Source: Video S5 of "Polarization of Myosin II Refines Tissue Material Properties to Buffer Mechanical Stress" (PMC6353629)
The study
The authors clamp living wing imaginal discs from late third-instar Drosophila larvae in a custom stretching device, culture them ex vivo, and study how the epithelium responds to mechanical stretch.

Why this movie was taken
It is one of the laser ablations used to probe tissue-scale tension. The disc, stretched for about 20 min, is cut with a pulsed two-photon laser along a line about 10 cells long, perpendicular to the stretch. All cells express E-cad::GFP (green), which marks cell junctions. It is a single panel and a single channel. The printed clock runs from 0 to 18 sec; the methods give about 0.63 s per scan for confocal imaging. Scale bar 5 µm. The stretch axis is horizontal in the paper's figures; it is not labelled here.

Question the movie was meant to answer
After a line of cells is cut, do the edges of the cut and the surrounding cells move, and if so in which direction, how far and how fast?

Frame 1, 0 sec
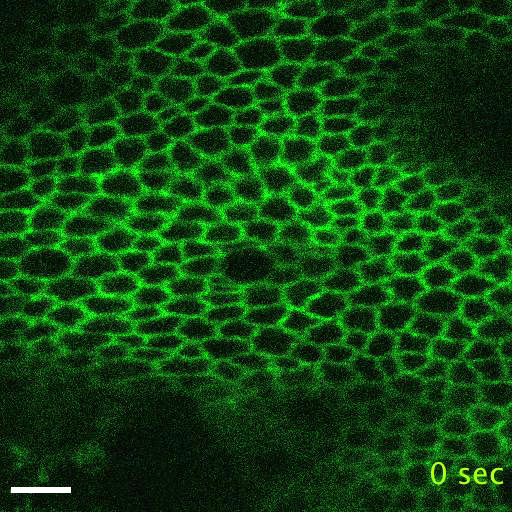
The apical surface of the wing disc, a single-layered, pseudostratified epithelium, is seen here as a mesh of adherens junctions. E-cadherin, carrying GFP, joins each cell to its neighbours and, through catenins, to cortical actomyosin. Myosin contraction and external pulling load this network, while neighbouring cells balance each other's forces, so a tissue under considerable tension can look still. The cut will break that balance along a line of about ten cells. The edges should retract if the tissue is taut, with an initial speed reflecting tension relative to viscous drag.

The sheet is still continuous, with no open wound. Many cells, especially left of centre, are elongated along the presumed stretch axis, roughly 3-4 µm long and 2 µm wide, while those to the right are rounder. That fits a tissue deformed by the clamp, although without a pre-stretch view the intrinsic pattern of cell shape could contribute. A few large, rounded apical profiles are probably cells entering mitosis. One lies mid-field, beside weak junctions and fine streaks; whether these reflect focus, scanning or the first laser effect cannot be told yet. Junctions fade at the margins probably because the curved, folded epithelium leaves the focal plane.

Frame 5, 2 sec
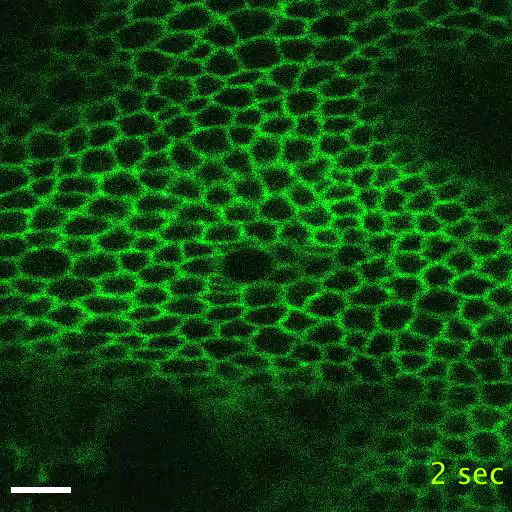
The epithelium is still in mechanical balance. Over these 2 s no junction breaks, no gap opens and no cell changes neighbours or visibly changes shape, so the effect of the cut has not yet appeared. This stillness does not mean low tension: each vertex is held by opposing pulls from its junctions. It also suggests that, about 20 min into the stretch, any remaining creep or myosin-driven remodelling is too slow to register in seconds, making this a steady baseline for judging recoil.

The large mid-field cell keeps its size and its faint E-cadherin outline, as expected if it is rounding for mitosis, which in flies takes minutes; weak junctions alone cannot prove that. The fine streaks beside it also persist through successive scans, so they are unlikely to be scan noise. With no retraction around them, they are probably pre-existing membrane or junction structure rather than early laser damage.

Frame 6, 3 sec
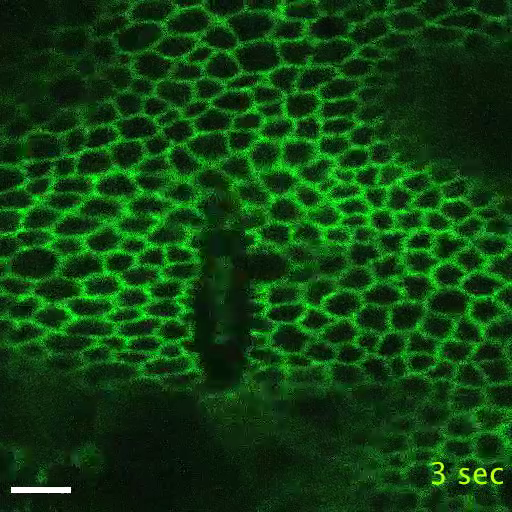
The epithelium has been cut, and its stored tension is pulling the two sides apart. Within about a second, a spindle-shaped gap roughly 16 µm long and up to 4-5 µm wide opens across the presumed stretch axis. Lost E-cad::GFP alone could be bleaching, but intact cells flanking the middle of the cut move about 1.5-1.7 µm outward on each side, so load-bearing junctions and cortex have been severed.

Displacement falls to roughly 1.0-1.3 µm about 10 µm away and 0.7 µm nearly 20 µm away, so cells in between shorten along the recoil axis. The force was therefore carried across many linked cells. At the same moment, uncut cells beyond the end farther from the fold move about 0.5 µm toward the wound along the cut line, as a continuous elastic sheet would do when a slit springs open. Movement this fast points to elastic release against viscous drag, not myosin rebuilding or crawling. Clamp strain and resting actomyosin tension could both contribute; this cut cannot separate them.

The large mid-field cell rides outward with one edge and has lost its wound-facing border, so it was probably damaged. Faint signal inside the gap is probably debris or deeper tissue.

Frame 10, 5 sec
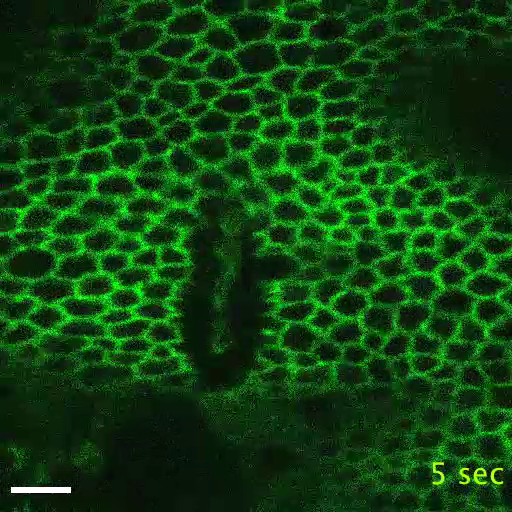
The wound is still opening, but the elastic release is slowing as the remaining tension works against drag. Over about 2.5 s the gap widens from roughly 4.5 to 6.5 µm. Each flank moves back by about another 0.7-1.0 µm, well below its initial speed, with no sign of reversal. Cells bordering the cut shift most, those about 10 µm away move roughly 0.5-0.6 µm, and even cells nearly 20 µm away move almost 0.4 µm, so tissue between them continues to shorten along the recoil axis. This decelerating spread suggests a viscoelastic sheet, though friction and strain within the cells cannot be separated here.

The gap gains width but no length because uncut tissue at its ends stays joined. Beyond the end farther from the fold, that tissue creeps another 0.1-0.2 µm toward the wound along the cut line, so the sheet narrows across the recoil axis while its flanks draw back. Short E-cadherin stubs ride back with one flank, probably severed junction ends. The faint central strip stays behind, so it is not firmly carried by either edge and may be debris or deeper membrane. The damaged large cell still has no clear wound-facing border. No junctional cable or closure is visible.

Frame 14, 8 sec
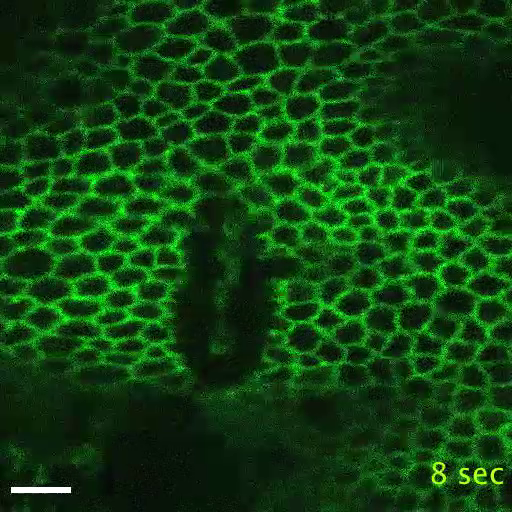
The wing disc epithelium is still relaxing outward, but more slowly, as the tension left after the cut works against the resistance of the intact cells. Over about 2.5 s, cells beside the widest part of the wound retreat about 0.4 µm per flank, roughly half their movement in the previous interval, and the gap reaches nearly 8 µm. Cells about 10 µm away shift only about 0.2-0.3 µm, so the flanks keep shortening along the recoil axis.

The opening is largest somewhat to the fold side of the middle and weaker toward both ends. Toward the end farther from the fold, flanks retreat only about 0.2-0.25 µm each, because uncut cells bridge the flanks there and probably restrain them. Close to the fold they retreat about 0.3 µm, and the wound end stays blunt; the junctions beyond it are out of focus, so what holds that end is unclear.

The damaged large cell remains a notch without a clear wound-facing junction, and it is starting to flatten as intact cells on either side of it along the margin close in. Neither a smooth E-cadherin margin nor inward movement of the flanks is visible; in other epithelial wounds, contractile actomyosin cables typically take minutes to form.

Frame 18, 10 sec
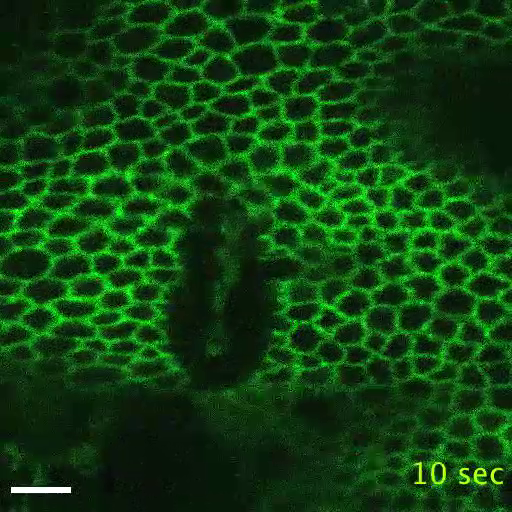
The wing disc epithelium is now in the slow tail of its relaxation, with the fastest release of tension already past. Over about 2 s the gap widens by around 0.7 µm, to roughly 8.5 µm, and its length barely changes.

The elongated cells at the margin move back about 0.5 µm and those on the damaged-cell side only about 0.15 µm. Uncut tissue beyond the end farther from the fold, on both sides of the cut line, slides about 0.1-0.2 µm toward the elongated flank as well, and so do cells far behind the opposite flank. Measured against that uncut tissue, the two flanks retreat almost equally, by about 0.3-0.35 µm each. Whole-tissue drift therefore explains the imbalance, and nothing here shows that the elongated flank holds more strain.

Neighbours remain joined and keep their arrangement, so cell shortening accommodates the recoil without visible rearrangement. The damaged large cell continues to flatten between its neighbours. The margin stays ragged, with no continuous E-cadherin rim or inward movement; passive relaxation still dominates over any repair contraction.

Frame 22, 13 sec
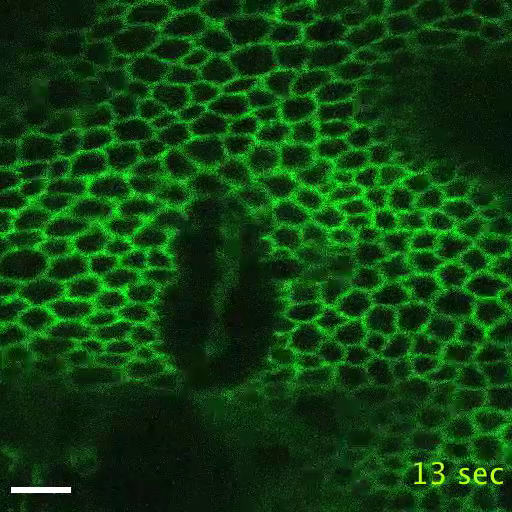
The wing disc epithelium is still creeping open and has not yet reached a new balance. Over about 2.5 s the wound widens from roughly 8.5 to just over 9 µm, and intact cells on the two flanks separate by about 0.5 µm, slightly less than in the previous interval. After the fast elastic recoil, this slow tail probably reflects viscous yielding within the cells and drag from their long basolateral bodies and the basal matrix, which this apical view cannot separate.

The elongated margin cells retreat about 0.4 µm and those several rows back about 0.3 µm; cells on the damaged-cell side retreat only about 0.1 µm. Uncut tissue beyond the end farther from the fold also shifts about 0.15 µm toward the elongated flank. Relative to it, both flanks retreat by about 0.25-0.3 µm, so continuing drift accounts for essentially all of the asymmetry and the recoil itself is nearly symmetric.

Cells keep their neighbours, and the wound margin remains ragged. No bright, continuous E-cadherin rim or inward movement suggests that closure has begun.

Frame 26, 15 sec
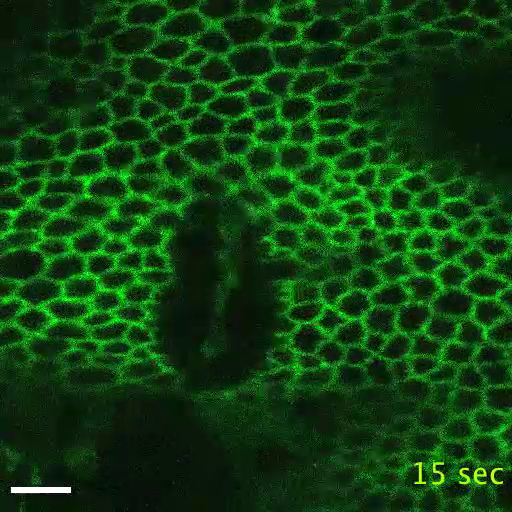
The wing disc epithelium is still creeping open, with its rate falling only gradually. Over about 2.5 s intact cells on the two flanks separate by about 0.4 µm, slightly less than in the previous interval and some thirty times slower than the first opening; the wound is now about 9.5 µm wide.

Most of the apparent movement is on the elongated flank, where margin cells retreat about 0.3 µm and cells several rows back about 0.2-0.3 µm, while cells on the damaged-cell side shift 0.1 µm. Uncut tissue beyond the end farther from the fold moves about 0.15 µm toward the elongated flank, so drift again explains this imbalance: relative to that tissue, both flanks retreat by about 0.2 µm.

Many cells on the elongated flank have shortened but remain elongated, although the direct pull across the cut has gone. Their shape is therefore probably not purely elastic stretch; cortical remodelling, intrinsic cell shape or basal anchorage could preserve it, and cells behind the margin may still carry some load. Neighbours stay joined, and no E-cadherin rim or inward movement has appeared.

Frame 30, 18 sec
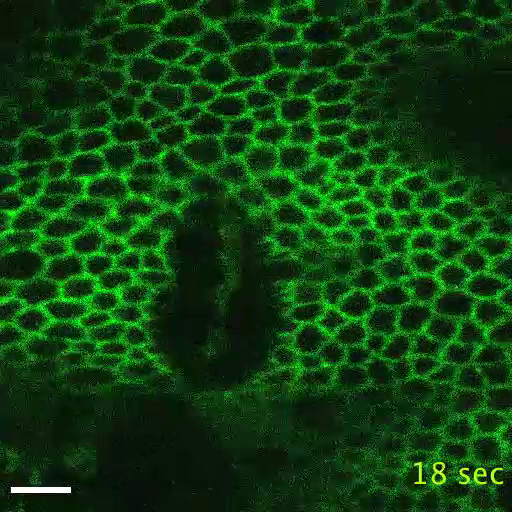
The wing disc epithelium is still creeping open and shows no plateau. Over the last 2.5 s intact cells on the two flanks separate by about another 0.4 µm, hardly less than in the previous interval, and the gap reaches about 10 µm. Elongated margin cells retreat about 0.25 µm and damaged-side cells about 0.15 µm. Uncut tissue beyond the end farther from the fold now barely shifts, and the flanks move more equally, which confirms that drift caused the earlier asymmetry.

A little over two fifths of the final flank separation appeared within about a second of the cut, and the rest through progressively slower creep. That course fits a taut, viscoelastic sheet losing stored tension against drag, with more than one relaxation time. How much tension the clamp added requires comparison with unstretched discs.

Surviving neighbours remain attached and many stay elongated. The damaged large cell has flattened to a narrow slot between its neighbours. No E-cadherin rim or inward movement appears, so any closure must begin later. The central strip has faded while E-cad::GFP in uncut cells has kept its brightness, so general bleaching is not the cause; a focus change or dispersing debris is more likely.

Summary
The wing disc epithelium is a sheet of cells coupled by E-cadherin junctions and cortical actomyosin. Pulls from neighbours balance at each junction, so from 0 to 2 s the tissue looks still despite its stored tension. By 3 s the laser has severed the network along a line about 16 µm long. The flanks spring apart, opening a 4-5 µm gap, the recoil passes through many rows of cells, and uncut tissue beyond the end farther from the fold is drawn toward the wound. The gap reaches about 6.5 µm at 5 s, nearly 8 µm at 8 s, 9 µm at 13 s and about 10 µm at 18 s, without levelling off. This fast start and long tail fit elastic release followed by viscous creep, though the movie does not identify what supplies the drag. Cells near the cut shorten along the recoil axis while keeping their width and neighbours, so their shape change absorbs the recoil. No continuous E-cadherin rim or inward movement of the flanks appears. Repair has not visibly begun, as expected: wing disc wounds elsewhere close at only about 0.7 µm² per minute (PMC12731943).

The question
Yes, clearly for movement. Both edges and surrounding cells move away from the cut, across its long axis. The 2 and 3 s frames show the first step, about 1.5-1.7 µm per flank within roughly a second; slow sampling makes that speed a minimum. From about 8 s the tissue also drifts by some 0.5 µm toward the elongated flank. Allowing for that, by 18 s cells near the margin have moved about 4 µm on each side, cells 8 µm away about 3 µm, and cells nearly 20 µm away about 1.5 µm, so the recoil is nearly symmetric. Frames at 8, 13 and 18 s show the slowing. Gap width also includes destroyed tissue, so cell displacement measures recoil better. The movie alone only partly answers the tension question. In the companion cut, made in tissue with rounder cells and presumably the anchored, unstretched disc, the flanks separate by only about 0.3 µm in the first step and 1.5 µm by 18 s, against 3.3 and 7.8 µm here. That fits added tension along the stretch and this being the stretched disc, but it is one disc of each, cut in tissue of different appearance.

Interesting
1. Uncut cells beyond the end farther from the fold move about 1 µm toward the wound along the cut line by 18 s, fading to 0.6 µm some 13 µm away. About half of this happens in the first step, before the drift begins, so it is probably elastic: the opening flanks draw the ends inward. Fairly high confidence. Test: displacement maps compared with elastic models and with perpendicular cuts.

2. Cells on the elongated flank shorten from about 3.5 to 2.9 µm but stay elongated, with length still about 1.7 times width against 1.3 in the companion tissue. Some elongation may be stored in remodelled cortex or basal anchorage, be intrinsic, or reflect load still carried behind the margin. Moderate confidence. Test: track cell shapes before stretch and after cuts made 1 or 20 min into it, with myosin inhibited or matrix digested.

3. The wound opens most a few micrometres to the fold side of its middle, then less again close to the fold, where its end stays blunt. The cut may continue out of focus, or the tissue on the two sides of its middle may differ in stiffness; the fold need not itself be softer. Low confidence. Test: volume imaging, and matched cuts near and far from folds.

